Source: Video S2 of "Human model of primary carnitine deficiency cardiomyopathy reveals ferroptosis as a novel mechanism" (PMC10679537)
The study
The authors make engineered heart tissues (EHTs) from human iPSC-derived cardiomyocytes of three genotypes: an isogenic control, OCTN2 (+/+); a homozygous OCTN2 (N32S) point mutation; and a full OCTN2 knockout (-/-). OCTN2, encoded by SLC22A5, carries carnitine into cells. They compare contraction, metabolism and cell composition.

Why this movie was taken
It is one of three representative videos, one per genotype, going with the video-optical contraction analysis. It should show one spontaneously beating OCTN2 (N32S) EHT, a fibrin gel cast with 1 million cells around a pair of flexible silicone (PDMS) posts. Greyscale video, single panel, no fluorescent marker. Scale bar 1 mm. Real frame interval, duration and exact culture day of this video are not stated; many frames in the file are repeats.

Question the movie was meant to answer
How does an EHT of this genotype look and contract on its own, in shape, length, rhythm and extent of movement?

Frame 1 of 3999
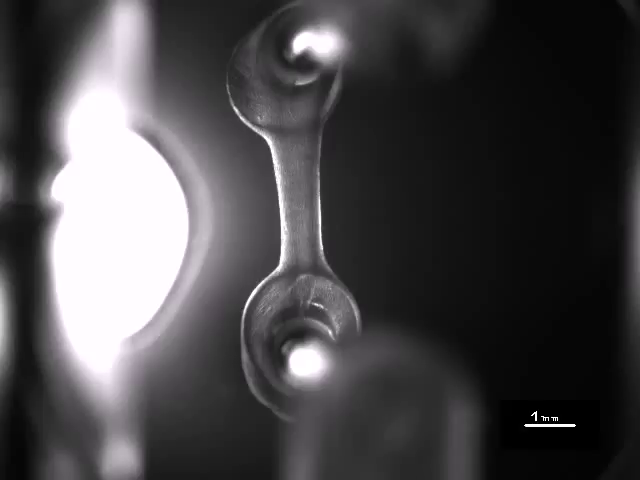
This engineered heart tissue is a strip of human iPSC-derived cardiomyocytes that should carry the OCTN2 N32S mutation, cast in fibrin around two flexible silicone posts. In such tissues, cells remodel and compact the gel over days, and tension between the posts aligns the cardiomyocytes lengthwise. Each spontaneous action potential lets in calcium, which releases more from the sarcoplasmic reticulum. Gap junctions spread the excitation, so the whole strip shortens and bends the posts, whose elastic recoil re-stretches it as calcium is pumped away. Post deflection therefore reports force.

OCTN2 imports carnitine, which long-chain fatty acids need to enter mitochondria for oxidation. The movie asks how the mutant tissue beats when that fuel route is probably restricted; it shows mechanics, not metabolism.

The tissue has already compacted into a continuous muscle strip: a slender, smooth-edged shaft, about 3 mm long and 0.7–0.9 mm wide, joins two broad loops that grip the posts. Faint lengthwise texture in the shaft suggests alignment along the load, though individual cells are not resolved. The inward-curved flanks fit cell-generated tension, but that shape persists between beats, so one frame cannot tell whether the tissue is relaxed or contracting.

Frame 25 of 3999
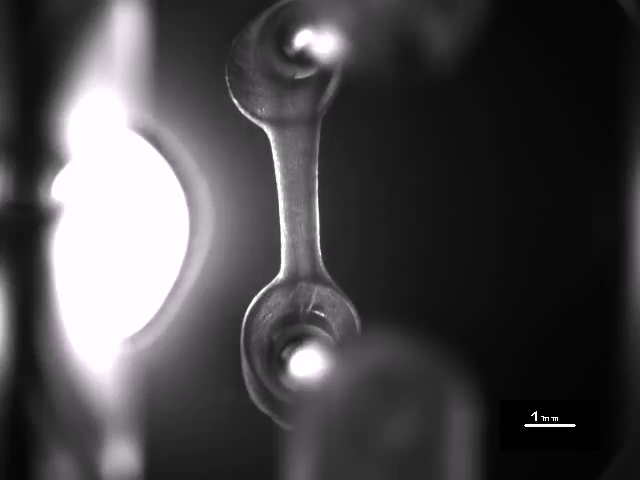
The tissue is relaxing: its two ends move apart, which settles the open question, since the opening frame caught a strip that was still shortened and is already longer by frame 8. The shaft lengthens by roughly 0.34 mm, about an eighth of its opening length, and slims by a few per cent, as expected if its volume stays nearly constant. The loops move outward in opposite directions by nearly equal amounts, so this is real re-lengthening rather than drift of the whole tissue.

Roughly three quarters of the lengthening is done by frames 13–15. The rest follows by about frame 22 and slows as it goes, so the strip has probably come close to its resting length. Underneath, SERCA is probably returning calcium to the sarcoplasmic reticulum while the sodium–calcium exchanger exports the rest. Cross-bridges detach as calcium leaves troponin, and the bent posts spring back and stretch the muscle. The shaft stays straight and both ends move back together, with no obviously lagging segment, which fits well-coupled cells. How far it had shortened at its peak is unknown, because the recording opens after that point. Without a known frame interval, relaxation speed cannot be compared with other genotypes.

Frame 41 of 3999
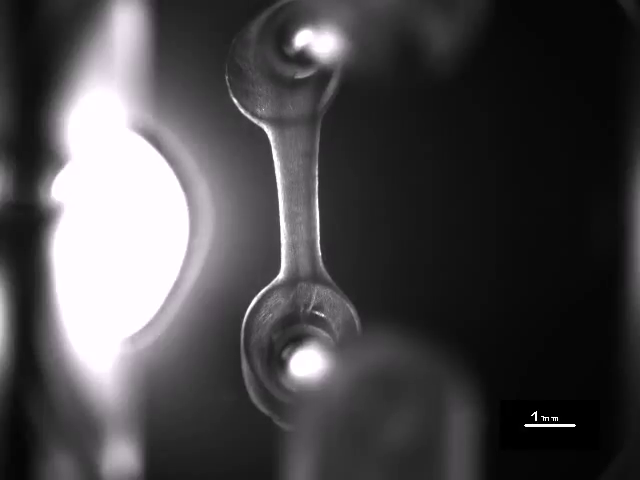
The tissue is resting between beats: both loops and the shaft hold the same position throughout, which supports the earlier reading that re-lengthening was essentially complete. At this length the passive and any residual active tension of the strip balances the elastic pull of the posts. Calcium is probably low enough that few cross-bridges are cycling.

No part of the shaft or loops twitches on its own, so there is no visible after-contraction or uncoupled local beating in this pause, although small calcium release events would not show up as movement. In iPSC-derived cardiomyocytes generally, immature membrane currents let the resting potential drift toward threshold, so some cells are probably depolarizing toward the next spontaneous beat. Because the file repeats frames, this stillness cannot be converted into a diastolic duration, and it says nothing yet about rhythm.

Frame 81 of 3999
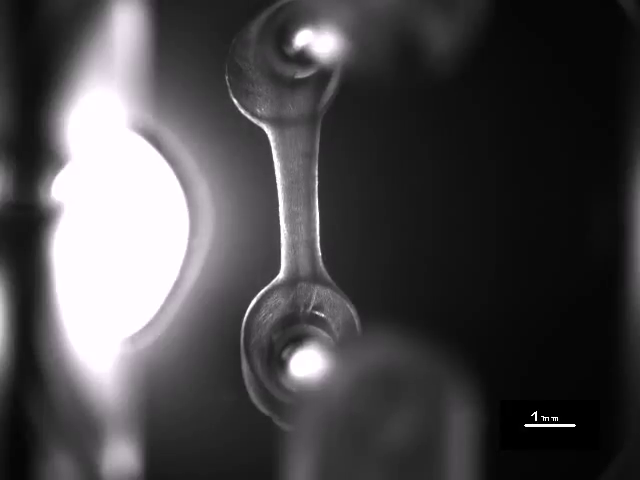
The tissue is still at rest: shaft length, width and both loops stay essentially as they were at frame 41, and no new beat is visible. The strip lengthens by only about another 0.01 mm, so the slow tail of relaxation is almost over. The load-bearing tissue has probably settled near a stable diastolic length, where its remaining tension matches the pull of the posts, although a small residual active tone would look the same.

The pause now covers between two and three times as many frames as the re-lengthening seen earlier, although that beat's relaxation began before the recording did. If the repeated frames are spread evenly, this tissue spends clearly longer resting than relaxing. One unfinished pause cannot show whether the beating is regular, and it cannot be attributed to the N32S mutation. The pacemaking cells have evidently not yet triggered a beat that visibly moves the tissue; any drift of their membrane potential toward threshold is invisible here.

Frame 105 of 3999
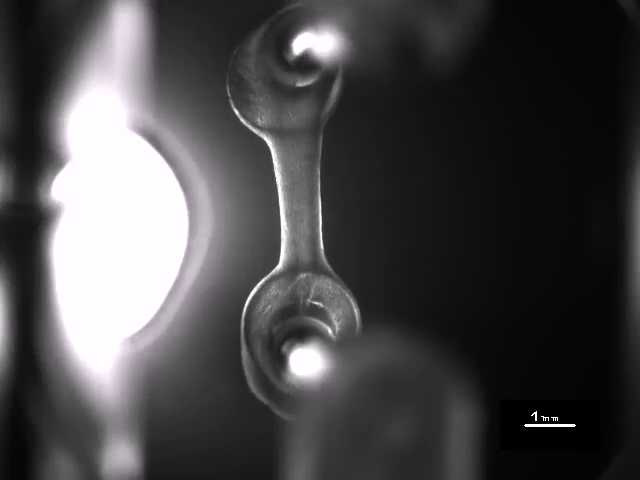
The pause ends and the tissue contracts, peaks and starts to relax. Between frames 81 and 99 both loops move toward each other by similar amounts, and the shaft shortens by roughly 0.5 mm, about 16% of its 3.1 mm resting length, while widening by 8–11%. That widening is close to what a strip of constant volume should show. More than half the shortening is done by frame 85 and nearly all by 92. By 105 the loops have begun to part again, so cross-bridge force has already passed the peak that the bent posts can balance.

Pacemaking cells have probably reached threshold, and the excitation has spread through gap junctions, raising calcium across the strip. Both ends move in step, with no bulging or lagging segment, which fits well-coupled cells, though conduction over 3 mm could be too quick to resolve here.

The strip shortens further than the 0.34 mm recovered in the opening frames, as expected if the recording began partway through that earlier relaxation; the two beats may well be equal in extent. N32S cells can evidently sustain coordinated contraction; whether it is weaker than in the control needs the companion movies.

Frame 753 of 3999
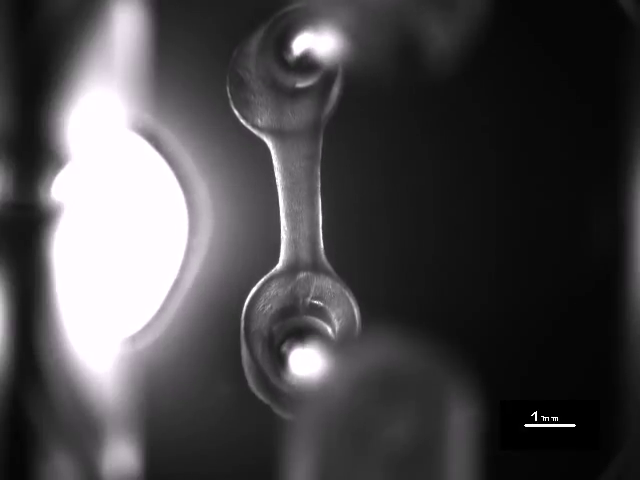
The tissue keeps beating spontaneously without visible change in structure or resting tone. Six more contractions have peaked since frame 105, each shortening the shaft by 0.49–0.51 mm. In the latest cycle the tissue is still re-lengthening at 649, is at rest from about 675 through at least 714, starts shortening again by 727 and reaches its shortest near 743. At 753 it has already regained about a fifth of that shortening, so it is in early relaxation, as it was at 105.

Both loops move inward together in each beat. The contractile apparatus and calcium cycling therefore sustain similar beats over this stretch, with no sign of fatigue or lasting stretch of the tissue. Successive beats start 106–110 frames apart with none missed, which fits a steady pacemaker, though repeated frames rule out a rate.

Substrates in the medium, probably mainly glucose, can evidently support this workload; glycolysis is a major energy source in immature iPSC-derived cardiomyocytes (PMC6769886). The movie cannot show how much fatty acid is used.

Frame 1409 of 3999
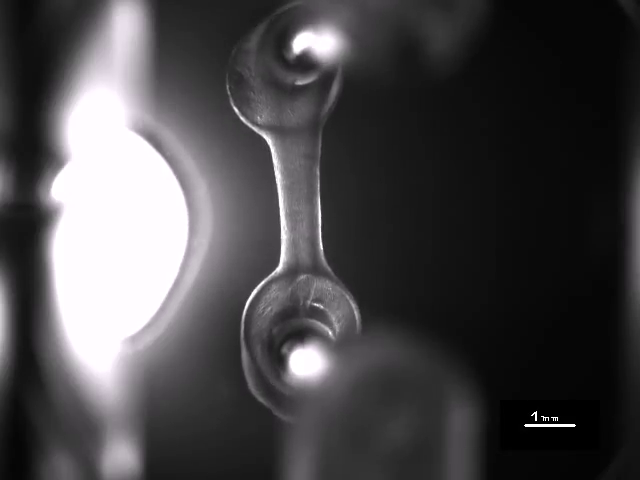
The tissue is still beating with the same form and strength six beats later, so excitation, calcium cycling and force generation have not visibly run down. Near frame 1394 the shaft reaches full shortening, again about 0.5 mm. The longer shaft and more widely spaced loops at 1409 show relaxation in progress, with about a third of that shortening recovered, not a weaker beat.

The preceding beat finishes re-lengthening by about 1331, and the strip then rests through 1370. Shortening is under way by 1380 and nearly complete by 1394. The fall is more gradual: by 1409, as many frames after the peak as the whole rise took, only part of the length is back. The tissue therefore relaxes more slowly than it shortens. Calcium removal and cross-bridge detachment probably set that slower phase, as in heart muscle generally, with the recoiling posts helping.

No beat is missed, but the last two come 111–112 frames apart instead of about 107. This slowing of roughly 4% leaves shortening unchanged, so it is probably a small drift in pacemaker timing, unless unevenly repeated frames add to it. The similar resting length argues against growing diastolic tone; none of this separates N32S from control.

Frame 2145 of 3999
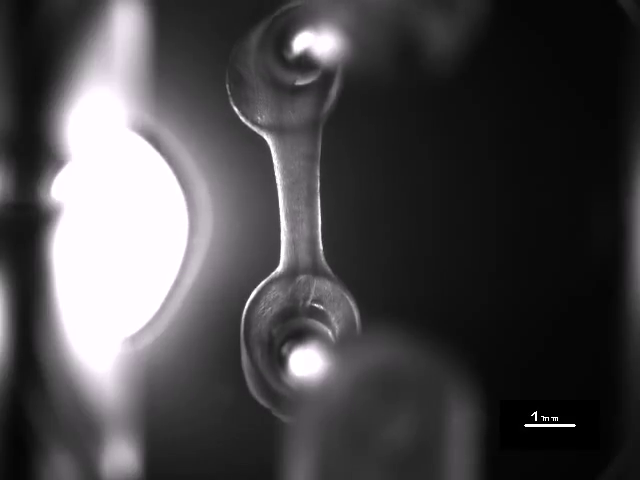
The tissue is beginning another spontaneous beat and has kept its beat pattern through many unseen cycles. The strip was near its fully contracted shape at frame 2054, re-lengthened mostly by 2067, and rested from about 2080 to 2132. By 2145 both loops have moved inward again.

The tissue matches its length at 1409 almost exactly, but from the opposite phase. At 1409 cross-bridge force was falling as the posts re-stretched the muscle; now force is rising, probably because calcium has just been released and is activating the myofilaments.

The contracted and resting shapes repeat those of earlier beats, so neither shortening nor diastolic length has visibly drifted. The cycle again spans roughly 100 frames, and no local twitch interrupts the sampled pause, which fits one dominant rhythm driving a well-coupled strip. Energy supply evidently still meets this unpaced, moderate load; a limited fatty acid reserve, if present, might show only under higher demand or as a difference from control.

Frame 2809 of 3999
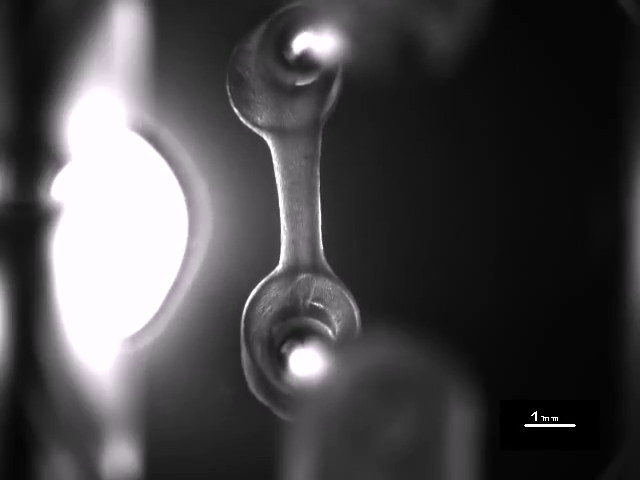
The mutant tissue is again early in relaxation and has kept the same working state through many cycles. It nearly matches its length at frame 2145, when force was rising, but now force is falling: the strip was most contracted around 2794, and by 2809 both loops have moved apart enough to regain about a quarter to a third of the 0.5 mm shortening.

One cycle earlier it was slightly further into relaxation at 2705, was almost re-lengthened by 2718, and rested from about 2731 until the late 2770s. Shortening then starts by 2780 and is complete by about 2794. This supports the fast-on, slower-off pattern seen at 1409: calcium release probably activates the strip nearly together, while calcium reuptake and cross-bridge detachment take longer.

Resting and contracted lengths differ from the earlier beats by no more than about 0.01–0.02 mm, and beats again come about 107 frames apart, so neither visible fatigue nor rising diastolic tone has developed. In patients, carnitine-deficient cardiomyopathy typically appears in childhood or adulthood (PMC3495906), so endurance across one short recording cannot exclude an energy deficit.

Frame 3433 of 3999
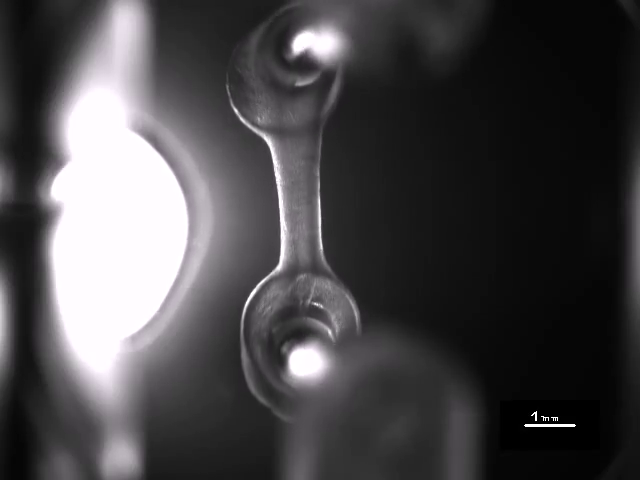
The tissue has launched another spontaneous beat, and its length nearly matches that at frame 2809, but now force is rising. It is near full contraction at 3329, re-lengthens from 3342 to about 3368, and rests through about 3420. By 3433 both loops have moved inward again and the shaft is shorter and slightly wider, so most of the shortening took a single sampled step while re-lengthening spanned several. This repeats the fast-on, slower-off pattern, probably near-synchronous calcium release followed by slower reuptake and cross-bridge detachment.

Resting and contracted lengths still show no visible drift, no local twitch interrupts the sampled pause, and beats since 2809 come 106–110 frames apart. One pacemaking source therefore probably still drives a well-coupled strip whose energy supply meets this unpaced load. The beat-to-beat spacing varies by a few frames, so the constancy is not simply one recorded beat replayed at a fixed interval. Any N32S effect on force or relaxation still needs the control video and real timing.

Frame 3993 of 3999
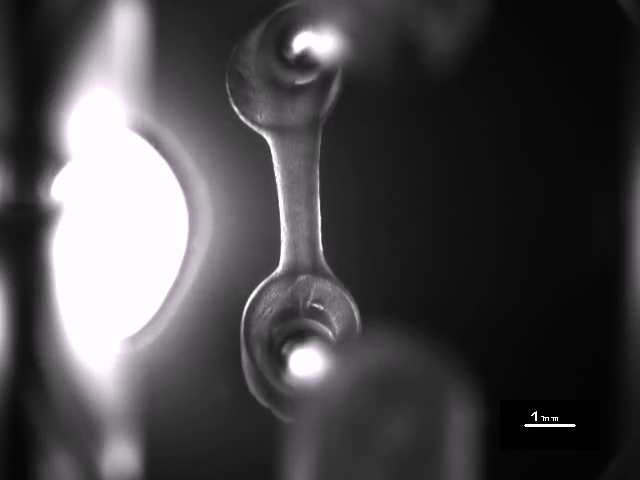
The tissue ends the movie as it began, beating on its own and partway through relaxation. At frame 3993 both loops are moving apart after maximal shortening around 3977–3980, and roughly half of the length has been regained. At frame 3433, by contrast, force was rising. One cycle earlier the strip was somewhat further into relaxation at 3889, had almost re-lengthened by 3902, and rested through 3954. Most shortening came by 3967, so contraction is again faster than relaxation, as expected if cross-bridges detach only as calcium is cleared.

The 37 contractions since frame 81 start 105–112 frames apart, with none missed or added, which supports one steady pacemaking source, although repeated frames still prevent conversion to a rate. Shortening remains about 0.5 mm in every beat. Resting length is only about 0.01 mm shorter than at the start, so there is no visible fatigue or meaningful rise in resting tone. This N32S strip therefore sustains coordinated, unpaced beating; the movie alone does not show whether force, relaxation or fuel use is impaired.

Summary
This cardiac muscle strip beats spontaneously as one unit. Its opposed loops move together, and its shaft, about 3.1 mm long at rest, shortens by about 0.5 mm, then is re-stretched by the elastic posts. Excitation probably spreads through gap junctions; released calcium drives cross-bridges, and calcium removal lets them detach.

The strip is already relaxing at frame 1, re-lengthens mostly by 13–15 and is at rest from about 25 to 78. It is shortening strongly by 85, peaks near 99 and is relaxing again by 105; frame 753 is also just past a peak, near 743. In all, 37 contractions follow the opening one, each 0.49–0.51 mm deep and on average 108 frames apart, with no missed, extra or weak beat. The final one peaks near 3980, and at 3993 about half its length is regained. Resting length drifts by only about 0.01 mm, so the strip shows neither fatigue nor meaningful rise in resting tone. Metabolism remains unseen.

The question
The movie answers this partly. The presumed N32S tissue is a compact, continuous strip about 3.1 mm long at rest and 0.7–0.9 mm wide, looped around both posts. It shortens by roughly 16%: compare frame 99, at the peak of a contraction, with resting frame 64. Frame 2809, early in relaxation, and frame 3993, about halfway through, show that its form and working range persist. The rhythm is regular in frame number, with intervals of 105–112 frames.

The companion videos, of genotype inferred only from file order, give a scale. The presumed control has a longer shaft (about 4.7 mm) that shortens by 0.86 mm, or 18%. The presumed knockout has a shorter one (about 2.5 mm) that shortens by 0.3 mm, or 12%. This tissue lies between them, but single tissues cannot establish an N32S effect. Beat rate, contraction and relaxation times need the real frame interval, and force also needs post stiffness.

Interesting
The cycle is remarkably even, suggesting one dominant pacemaking region. Intervals vary by only about 1.4%, and four beats in a row between about frames 1170 and 1510 come 3–4% late without any change in shortening. That variation argues against a replayed beat, though unevenly repeated frames could add to it. I am fairly confident of the regularity, less of its cause. Original timestamps would check the slowing; voltage-dye mapping could locate the origin.

Relaxation takes longer than shortening, roughly 30 frames against 20, followed by a nearly flat rest of about half the cycle. Calcium removal probably limits relaxation, though post recoil and tissue viscosity also contribute. I am confident of the asymmetry, less of what sets it. Simultaneous calcium and force recording, paced at matched rates across genotypes, with and without partial SERCA inhibition, would test it.

The shaft tapers, from about 0.9 mm near one loop to 0.7 mm farther along, both at rest and contracted. Unless thickness compensates, stress is higher in the narrow part, perhaps because cells or compaction are uneven. Surface texture also draws together less in mid-shaft, by about 10%, than near the loops. Yet mid-shaft widens by about 8%, which fits fuller shortening there, so texture may underestimate strain. The taper is clear; its meaning and any uneven strain are guesses. Three-dimensional imaging of sarcomeres and cell density, with local strain mapping in replicate tissues, would test them.

